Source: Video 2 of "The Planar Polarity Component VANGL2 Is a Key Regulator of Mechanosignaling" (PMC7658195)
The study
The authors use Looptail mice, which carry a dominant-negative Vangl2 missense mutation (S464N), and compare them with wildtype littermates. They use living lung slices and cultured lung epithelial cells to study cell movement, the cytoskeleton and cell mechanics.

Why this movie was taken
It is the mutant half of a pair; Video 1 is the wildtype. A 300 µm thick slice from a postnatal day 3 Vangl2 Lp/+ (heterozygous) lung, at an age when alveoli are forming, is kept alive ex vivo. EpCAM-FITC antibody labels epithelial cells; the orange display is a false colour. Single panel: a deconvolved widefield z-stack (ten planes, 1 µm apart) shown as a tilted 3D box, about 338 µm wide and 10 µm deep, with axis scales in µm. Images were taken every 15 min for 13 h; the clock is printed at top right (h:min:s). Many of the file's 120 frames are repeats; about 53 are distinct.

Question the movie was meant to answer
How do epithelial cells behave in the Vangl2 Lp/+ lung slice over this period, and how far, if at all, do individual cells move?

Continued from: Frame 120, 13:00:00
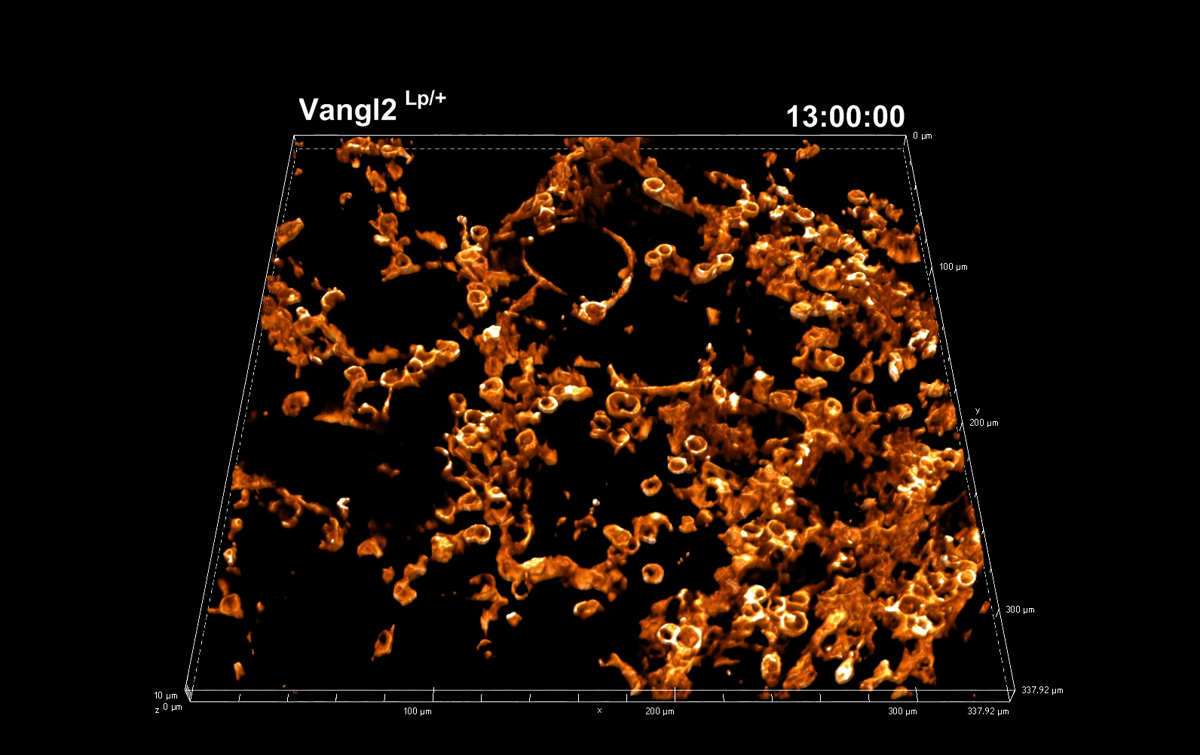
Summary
This postnatal day 3 lung slice keeps most of its recognisable rounded epithelial cells anchored while the thin epithelium around them comes and goes. EpCAM marks epithelium only; the rounded cells are probably type II cells, since most EpCAM-labelled cells in such slices carry SP-C (PMC6414680). The trio beside the central sheet and the cell in the larger airspace's rim end within about 2–3 µm of where they began.

The smaller airspace's upper rim breaks by 1:45 and is nearly gone by 6:30, with only traces at 9:45. The larger rim breaks open between 6:00 and 6:30, is nearly complete at 9:45, reopens by 10:30 and partly returns by 13:00. The front-right wall fills in until 5:15, then opens along with the other walls, and packed rounded cells emerge in it without visible arrival. All quarters of the slice gain and lose thin epithelium together, so these swings fit the slice or focus moving through the 10 µm imaged depth. A slower difference, with the front right keeping epithelium that the back loses, suggests tilt. Lasting changes, such as the front-centre band and the oval opening in the central sheet, could be one-way drift or real remodelling; the movie cannot separate these.

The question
The movie answers partly. Rounded cells that can be followed barely migrate: about 2–3 µm at most for the landmarks, under about 0.25 µm per hour net, and a median near 2 µm over 8 h for roughly 160 features that stay trackable. Their outlines change more than their positions.

The answer does not extend to every cell. Some vanish or appear, flat cells lack separable outlines, and movement in depth is poorly sampled; tracking also favours cells that stay put. The image is steady sideways, probably because drift was corrected, so any shared lateral tissue movement would be hidden. The same rough tracking of the wildtype Video 1 gives a similar median, near 2 µm, and its thin epithelium also fluctuates all at once. In other wildtype P3 slices many cells move less than 2 µm in 8 h and about 6% move 6–13 µm (PMC6414680). Any VANGL2 effect may therefore lie in a small motile minority, which this pair cannot resolve without careful tracking in replicate slices.

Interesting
First, a rounded cell at the left airspace's front wall has a slender stalk, about 20 µm long, that persists for 13 h although the cell's own outline opens and merges with the wall. The stalk's far end joins a flap of epithelium, so it is more likely a strut or wall edge than an exploratory protrusion. Confidence is high in its persistence, moderate in this reading. Mosaic membrane labelling with actin and elastin staining would test it.

Second, separate epithelium at the front centre joins into a band by 2:45, across a gap of about 10 µm, and the band survives every later fading. It could be a wall or septum reshaping, though one-way depth drift is equally plausible. Confidence is high in the joining, low in its cause. Deeper stacks with fixed reference beads, with and without myosin inhibition, would decide.

Third, packed rounded cells emerge in the front-right wall, first as rings about 5 µm wide near 3:15 and about 10 µm by 6:30, and one trio member acquires a second ring from about 8:45 that shares its outline by 13:00. Wildtype cells can migrate into clusters (PMC6414680), but here widening in place favours new depth; division or rounding of stressed cells remains possible. Confidence is moderate. Nuclear tracking, EdU, SFTPC and a death marker would distinguish them.

